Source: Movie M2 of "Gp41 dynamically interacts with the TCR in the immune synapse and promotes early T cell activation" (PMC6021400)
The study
The authors use single-molecule localization microscopy to examine how the HIV-1 envelope protein gp41 is arranged relative to the T cell antigen receptor (TCR) at the plasma membrane of Jurkat E6.1 CD4+ T cells.

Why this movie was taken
It is the live-cell part, following a cell landing on a coverslip coated with anti-CD3, which stimulates the TCR. The cell expresses TCRζ-Dronpa (green) and PAmCherry-tagged gp41 from the JRFL isolate lacking most of its ectodomain (red). Imaging is two-colour PALM in TIRF mode, so only the cell footprint near the glass is seen. Spots are photoactivated molecules detected in a short time window, a sample rather than all molecules; yellow is overlap. Single panel, 60 frames. The paper gives 3.8 s time resolution for Movies M1 and M2; no clock is printed. The scale bar is unlabelled (2 µm in the related figure). M1 and M2 differ in Kalman filtering; the wording suggests M2 is filtered, but this is unsure.

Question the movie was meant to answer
Where and when do TCRζ and gp41 appear in the footprint, and how does their relative arrangement change over time?

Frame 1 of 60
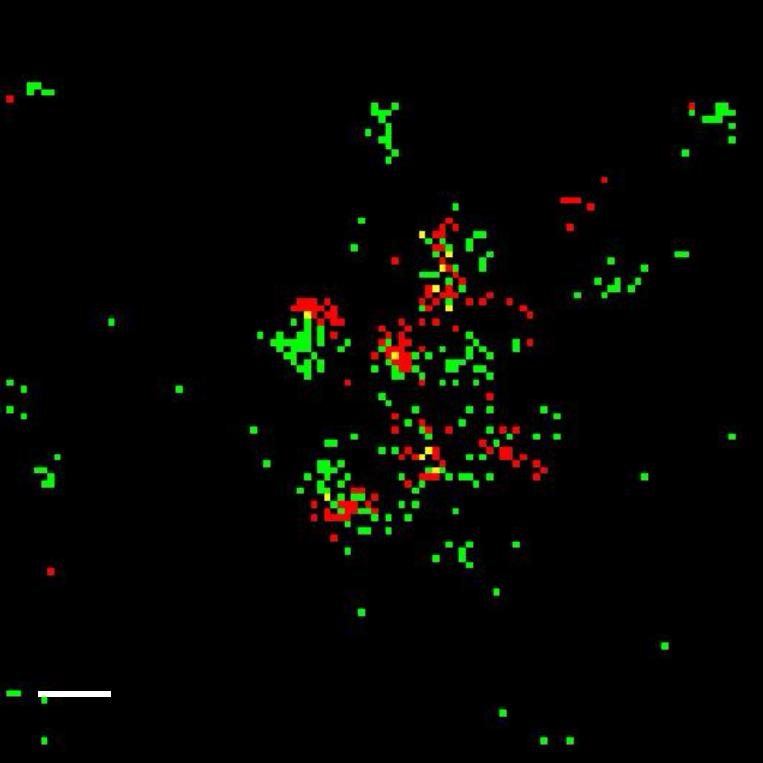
A Jurkat T cell is making contact with an anti-CD3 surface that mimics antigen. Antibody binding to CD3 holds the TCR complex at the glass. From other work, Lck then phosphorylates the ITAMs of TCRζ, receptors gather into signalling microclusters, and actin polymerisation spreads the contact. The second protein, gp41, is the membrane-spanning part of HIV-1 Env. With most of its ectodomain removed, any arrangement relative to the TCR should depend mainly on its transmembrane segment, its cytoplasmic tail and the way the cell sorts and delivers it. The movie asks whether the two proteins share sites as the contact develops.

Both proteins are already at the contact, in separate patches across a footprint roughly 7 to 9 µm wide if the bar is 2 µm. This probably reflects an early contact touching at several points, though sparse sampling could also make it look patchy. In one patch at the footprint's edge, gp41 caps one side of a dense TCRζ cluster. Another near the centre has a gp41-rich core with TCRζ around it, and elsewhere the two intermingle. Few positions contain both, so they are neighbours more often than coincident. Isolated TCRζ detections far outside may be background rather than this cell's membrane.

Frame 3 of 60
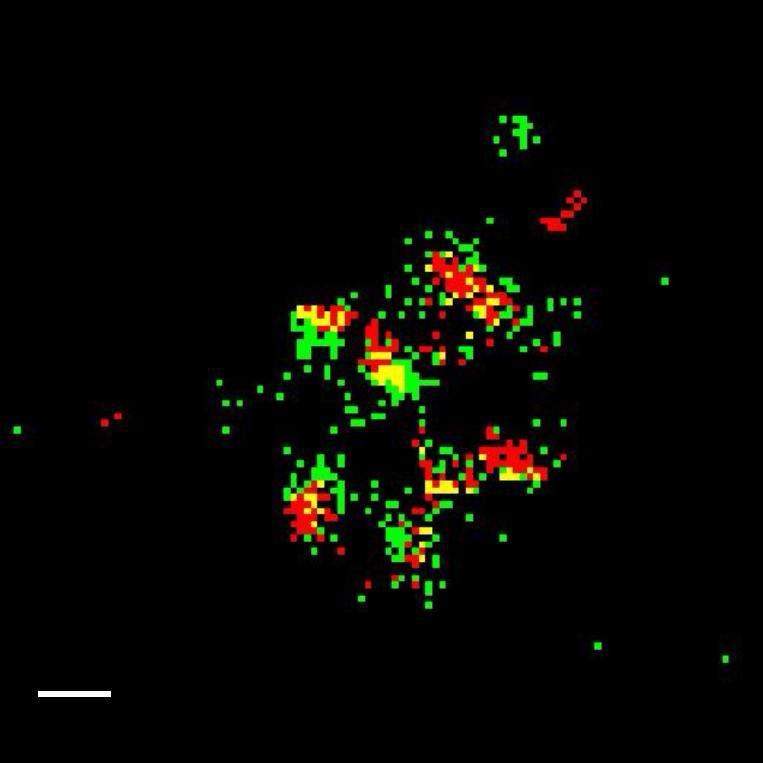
The cell is holding TCRζ and gp41 at a few contact sites rather than spreading its footprint. Over roughly 8 s, several patches recur in nearly the same places although most positions in them are newly detected, while the membrane between them yields few detections. This supports real, persistent clusters over sparse sampling alone. They also look denser, but new detections do not rise in the second step; the display keeps earlier ones on show. Anti-CD3 probably holds the TCRζ clusters in place. gp41 could gather there by lateral trapping, by vesicle delivery, or simply because those membrane patches press closer to the glass.

The two proteins now share more positions, most clearly in the central cluster, where a mixed core lies between a gp41-rich side and a TCRζ-rich side. Sharing rises from what random overlap of neighbours would give to clearly more than that. The peripheral cluster that gp41 capped keeps this polarity, but TCRζ now also appears within the cap. Retained detections inflate the count, since an isolated gp41 streak outside the main footprint repeats unchanged. Each position spans about 0.2 µm, so sharing one shows proximity, not binding.

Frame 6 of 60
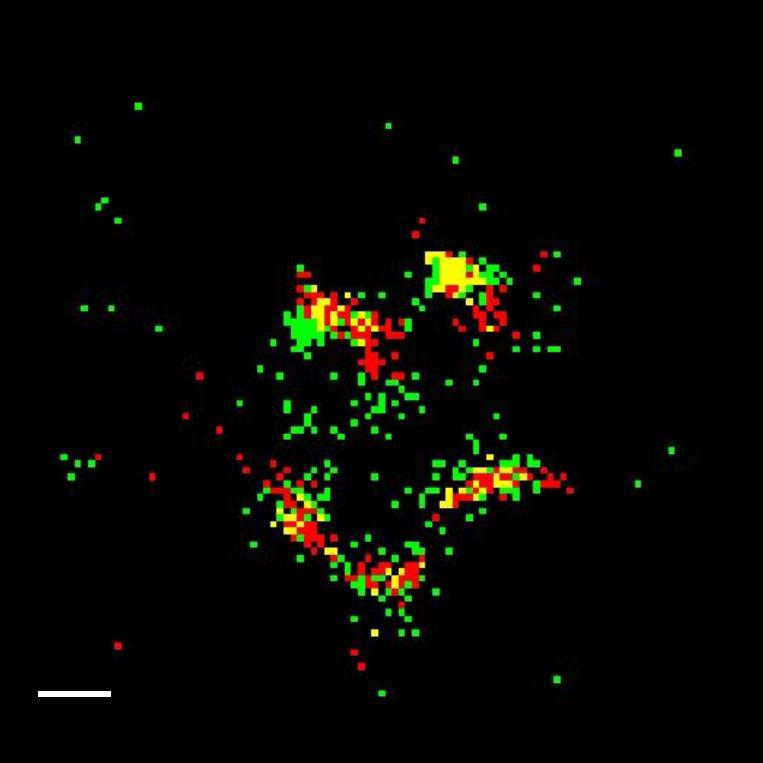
TCRζ is adding to peripheral sites that gp41 already occupied, so the two proteins mix more there over about 11 s. The upper patch shows this best: gp41 dominated it at first, then shared positions increased step by step until they filled its core. The right-hand and lower-left patches also become more mixed. Anti-CD3 capture of arriving receptors could explain this, as could tighter membrane contact bringing both proteins into view. By the last step new TCRζ detections in the upper patch have fallen by more than half, so its full core partly shows receptors sampled several seconds earlier.

The trend is not uniform. The central cluster quickly lost its dense TCRζ and mixed core, while gp41 persisted and now bridges to the peripheral cluster, whose TCRζ-rich side remains distinct. Overlap and persistence there were therefore briefer than the last note implied. gp41 now lies mostly in patches around a middle holding scattered TCRζ, perhaps reflecting uneven adhesion.

The display exaggerates the mixing: an isolated TCRζ group outside the footprint repeated unchanged before vanishing, and isolated TCRζ detections stay visible about 11 s and gp41 about 8 s.

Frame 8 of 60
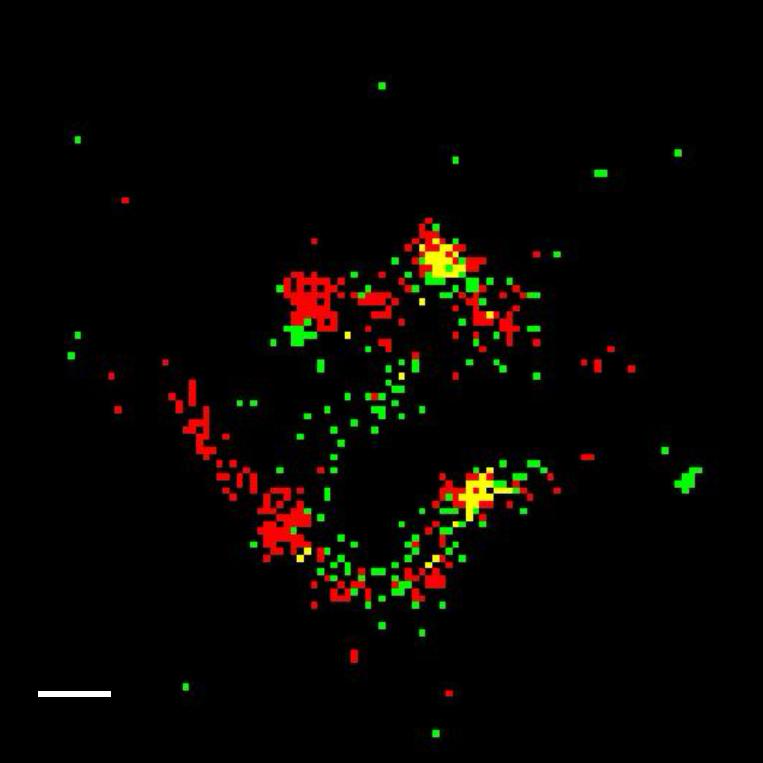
The contact is dividing into regions where TCRζ and gp41 behave differently. On one side, the cluster that gp41 first capped and its neighbour along the footprint edge lose most shared positions over about 8 s, while gp41 becomes denser. On the opposite side, two patches keep mixed cores, one of them more compact than before. The earlier trend toward mixing was therefore local, and it reversed in the neighbouring edge patch.

Membrane lift-off or poor focus should dim both proteins, so neither easily explains selective TCRζ loss. Lateral redistribution could, as could uneven Dronpa activation or bleaching. The small TCRζ remnant beside the cap gains no new detections in the last step, so it probably shows receptors already gone or no longer sampled rather than an anchored group.

gp41 also fills in a line about 4 µm long leading outward from the edge patch, where only scattered molecules appeared before. TCRζ is nearly absent there. This is perhaps a new protrusion or fold touching the glass, showing that gp41 can populate contact membrane without a detectable TCRζ cluster.

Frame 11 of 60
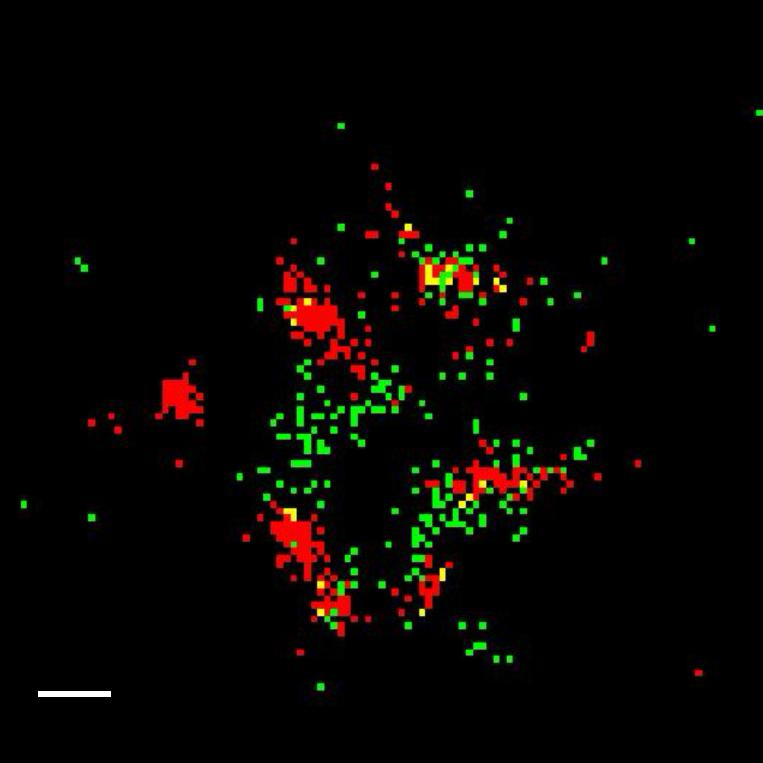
The contact is sorting the two proteins into different zones. Over about 11 s, TCRζ accumulates as a loose field between the two gp41-rich patches on one side, while gp41 stays concentrated within those patches. The two mixed cores on the opposite side break up: the upper keeps only a few shared positions, and the lower of the two resolves into a gp41-rich strip flanked by scattered TCRζ. Because TCRζ rises in one region while it thins in these cores, uniformly changing Dronpa activation cannot explain the pattern. Newly adhering membrane capturing receptors on anti-CD3 is plausible, as is lateral redistribution.

The dense TCRζ remnant beside the gp41 cap vanished within one frame, as expected for a group that was no longer being sampled.

The gp41 line first becomes more continuous, then loses its middle, leaving a compact cluster at its outer end. If it was a protrusion, its shaft may have lifted while the tip stayed attached, or gp41 may have moved toward the tip. TCRζ remains undetected in that cluster.

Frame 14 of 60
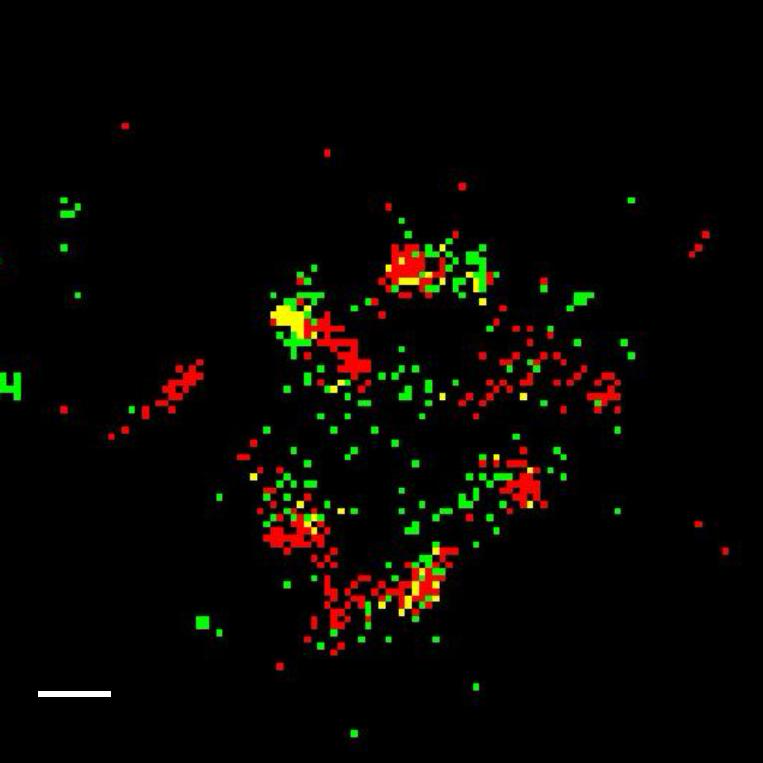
The contact is remixing TCRζ and gp41 at some edge sites, so the sorting I described was not lasting. Over about 11 s, TCRζ gathers on the outer flank of the upper-left gp41 patch, then fills its core with shared positions, while a gp41-rich strand extends inward. Much of the TCRζ gain lies away from the neighbouring loose field, which thins, so capture of receptors at newly adhering edge membrane is as plausible as transfer from that field. The lower cluster, at the bottom of the footprint, also gains a mixed core, whereas the right-hand cluster stays unmixed. The upper patch becomes polarised, with gp41 concentrated on one side and TCRζ on the other.

TCRζ now dots the formerly empty centre, and gp41 appears across the right side with few shared positions, perhaps as gaps in adhesion close. The outlying gp41 cluster loosens back into a streak, making a stably attached tip less likely.

Most remodelling appears between 4 and 8 s into the interval, though filtering could blur its timing.

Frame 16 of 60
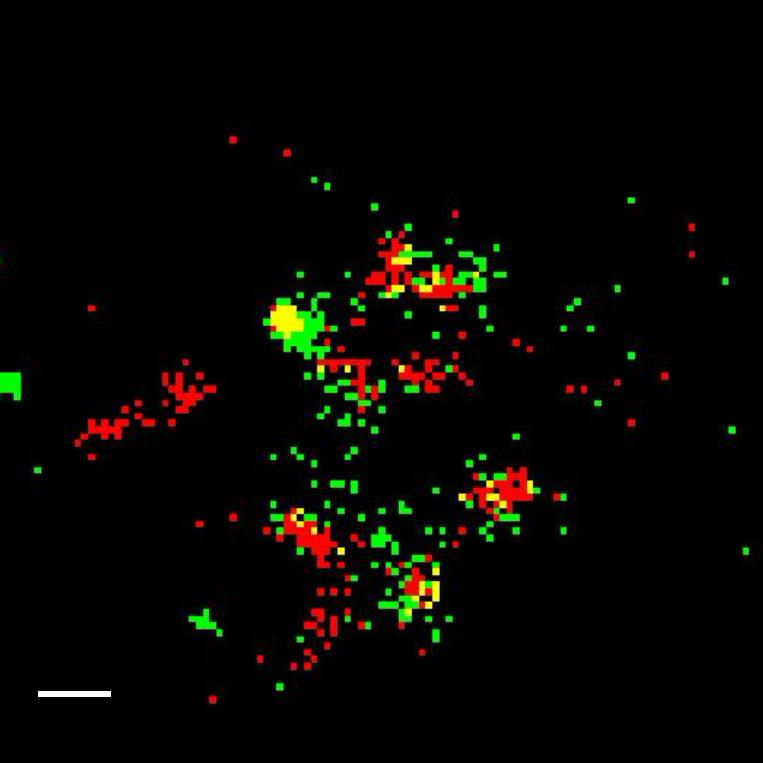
TCRζ is consolidating around one stable mixed site while gp41 is being redistributed beside it. Over about 8 s, the upper-left cluster keeps its compact mixed core, and TCRζ fills in densely on its inward flank, just where the gp41 strand had joined it. The strand thins and breaks away there, leaving gp41 further inward. Anti-CD3 probably retains receptors at this core; gp41 could be displaced or simply less well retained, and the frames cannot separate these.

The upper patch does the opposite: gp41 extends into its TCRζ-rich side, creating shared positions and ending the clear polarity of the last note. The right-hand cluster also gains a few.

Scattered gp41 on the right thins over both steps and TCRζ is sparse there, so my idea that adhesion gaps were closing looks wrong; loose membrane may have lifted. The outlying gp41 gathers inward, then reappears along an outer segment, still almost without TCRζ, consistent with a flexible protrusion touching the glass intermittently.

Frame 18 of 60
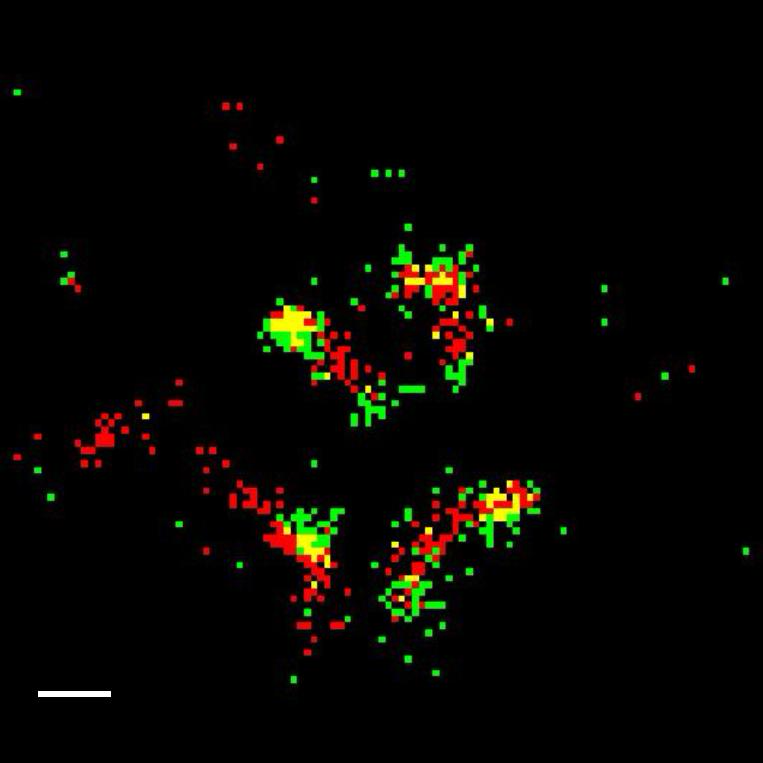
The contact is gathering TCRζ and gp41 into connected bands while its middle empties. Over about 8 s, gp41 fills the gap between the right-hand and lower patches, and the scattered TCRζ between upper and lower clusters largely disappears, mostly in the second half. Uneven adhesion, with the centre lifting while folds or ridges press on the glass, could explain this; so could lateral clustering. Filtering may make the clearing look abrupt.

Mixing also spreads. gp41 enters the TCRζ-rich inward flank of the upper-left core, enlarging the shared region, and its strand rejoins that core. The strand's earlier break was therefore temporary, which argues against lasting displacement of gp41 by TCRζ. The right-hand cluster regains a mixed core, while the lower-left one forms a mixed interface between outward gp41 and inward TCRζ.

From that lower-left cluster, gp41 also traces a new line outward, as the outlying streak loses its inner segment. This could be a protrusion shifting its contact, or a second one.

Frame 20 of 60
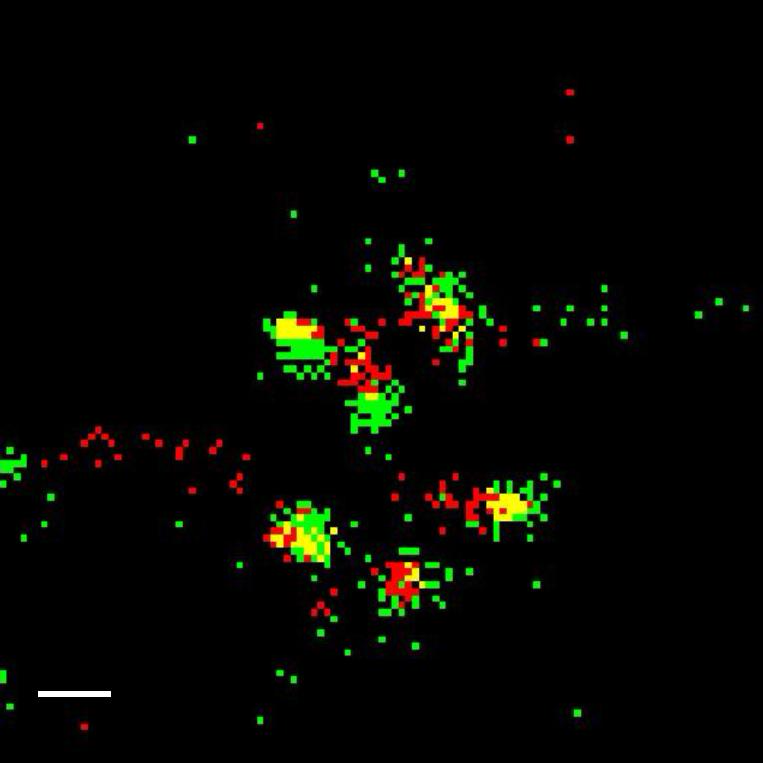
The contact is breaking its bands back into compact clusters, each pairing TCRζ with gp41 differently. Over about 8 s, gp41 thins between the right-hand and lower patches and along both extensions of the lower-left cluster, so the bands in the last note were transient. Loose membrane lifting between anchored sites is plausible, as is gp41 moving into the clusters.

TCRζ meanwhile condenses into a dense cluster, roughly 1 µm wide, at the inward end of the gp41 strand, where little gp41 is detected. Within one step it filled in from scattered molecules, suggesting receptor capture by anti-CD3 or coalescence of nearby receptors. The upper-left cluster also re-sorts, with TCRζ alone on its inward flank and a smaller mixed core outward. By contrast, mixing spreads into the gp41-rich side of the lower-left cluster.

The outlying gp41 spreads into a thin arc. TCRζ appears near its outer end, perhaps a protrusion tip or a neighbouring cell.

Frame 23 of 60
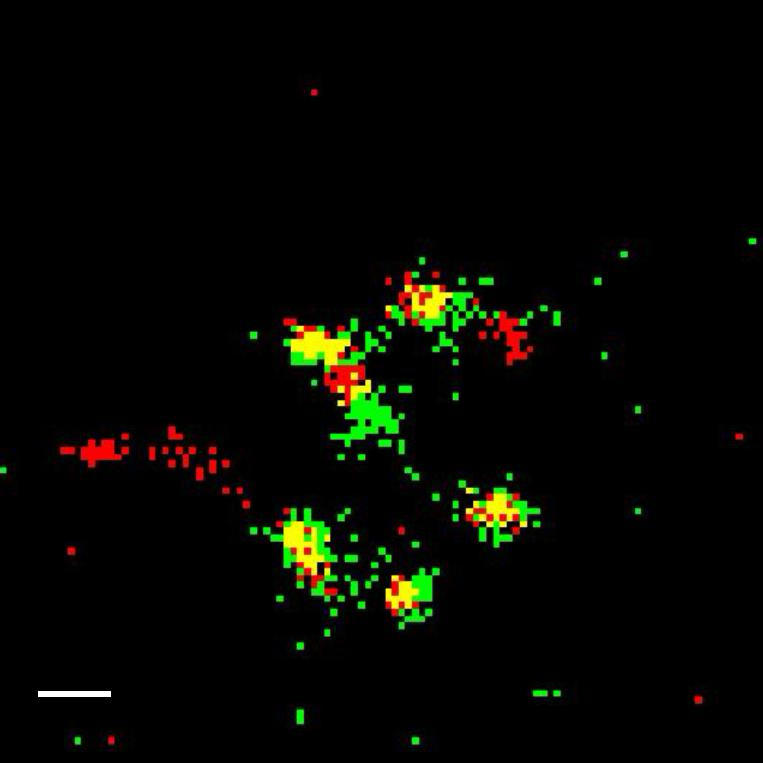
The contact is drawing TCRζ and gp41 together at its edge sites, so the differently sorted clusters of the last note converge on mixed cores over about 11 s. Shared positions across the cell rise by nearly half, to about twice what random overlap within such crowded patches would give. The lower-left and upper clusters mix first; the upper-left follows as gp41 fills its TCRζ-rich inward flank, reversing the re-sorting I described. The lower cluster mixes last. The right-hand one keeps its mixed core throughout, while gp41 trailing inward from it disappears. Membrane pressing tightly at anti-CD3-anchored spots could show both proteins, as could gp41 being trapped or delivered there.

Close contact alone does not explain everything. The inward TCRζ cluster persists with few shared positions except where it meets the gp41 strand, now condensed into a compact bridge. Beside the upper cluster, a new gp41 patch grows and persists almost without shared TCRζ.

The outlying gp41 condenses toward its outer end. TCRζ there repeats unchanged, perhaps through filtering, then nearly vanishes, weakening the case for a TCRζ-bearing tip.

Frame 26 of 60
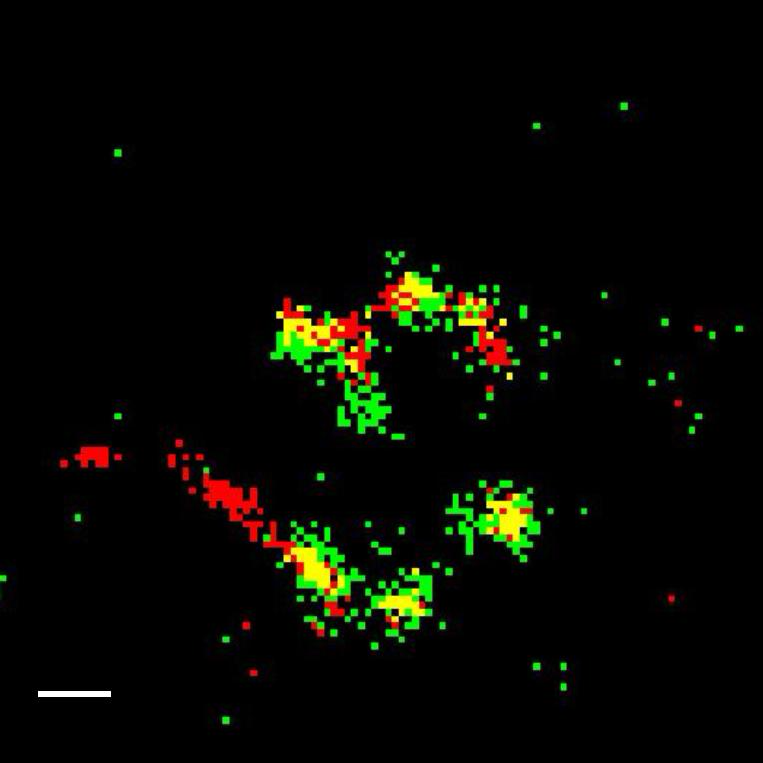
The contact is keeping its mixed cores at the lower edge while gp41 links other sites together. The lower-left, lower and right-hand clusters hold shared TCRζ and gp41 throughout about 11 s, making this mixing steadier than most earlier episodes and consistent with anchored, closely pressed membrane.

gp41 fills the inner part of the outlying streak first in its middle, then progressively inward until it meets the lower-left cluster. Transport toward the cell body is possible, but so is a protrusion laying down onto the glass from its middle inward. The join suggests that the streak belongs to this cell, and the near-absence of TCRζ along it shows that gp41 needs no detectable TCRζ there.

TCRζ and gp41 also form a mixed bridge between the upper cluster and the neighbouring gp41 patch, so that patch was less separate than I implied. Meanwhile the inward TCRζ cluster loosens without gaining gp41, perhaps as receptors disperse or its membrane lifts.

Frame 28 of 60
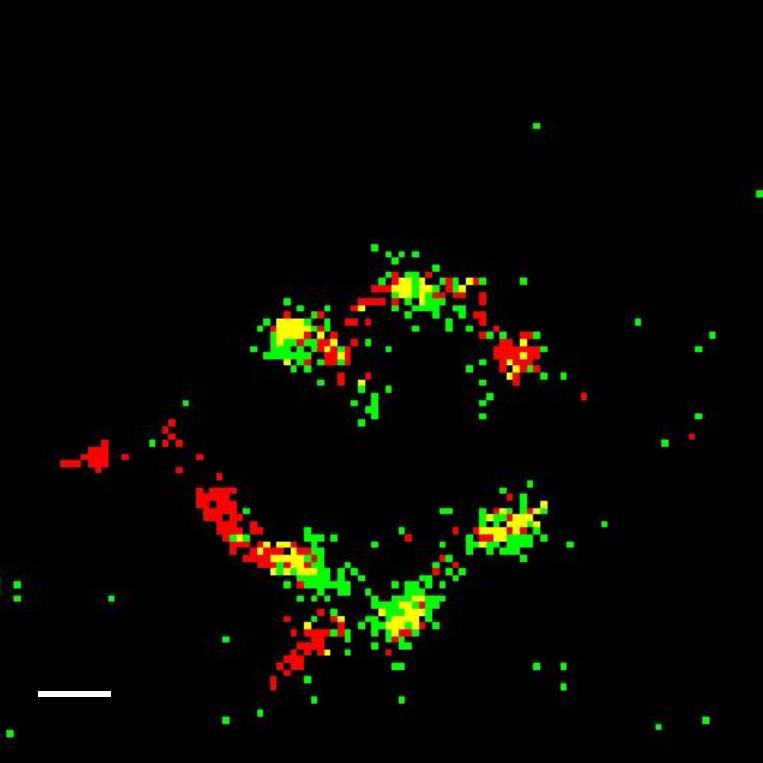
The contact is withdrawing from its interior while gp41 extends along its margin. The inward TCRζ cluster shrinks stepwise to a few molecules over about 8 s, as older detections expire with few new ones replacing them, and the gp41 strand beside it thins too. Losing both proteins there favours membrane lift-off, though bleaching or dispersal could contribute. The upper-left core next to them stays compact and mixed, as expected if it is better anchored.

From near the lower-left cluster, gp41 fills in a second outward line, about 2 µm long and nearly free of TCRζ, roughly where one appeared and faded before. This is probably a fold or protrusion touching the glass again. The lower-left cluster itself becomes graded, mostly in the second step: gp41 toward the older streak, a smaller mixed zone, then TCRζ inward.

The right-hand core becomes less compact but keeps most of its shared positions, as does the lower core. The mixed bridge from the upper cluster thins as gp41 gathers in the neighbouring patch.

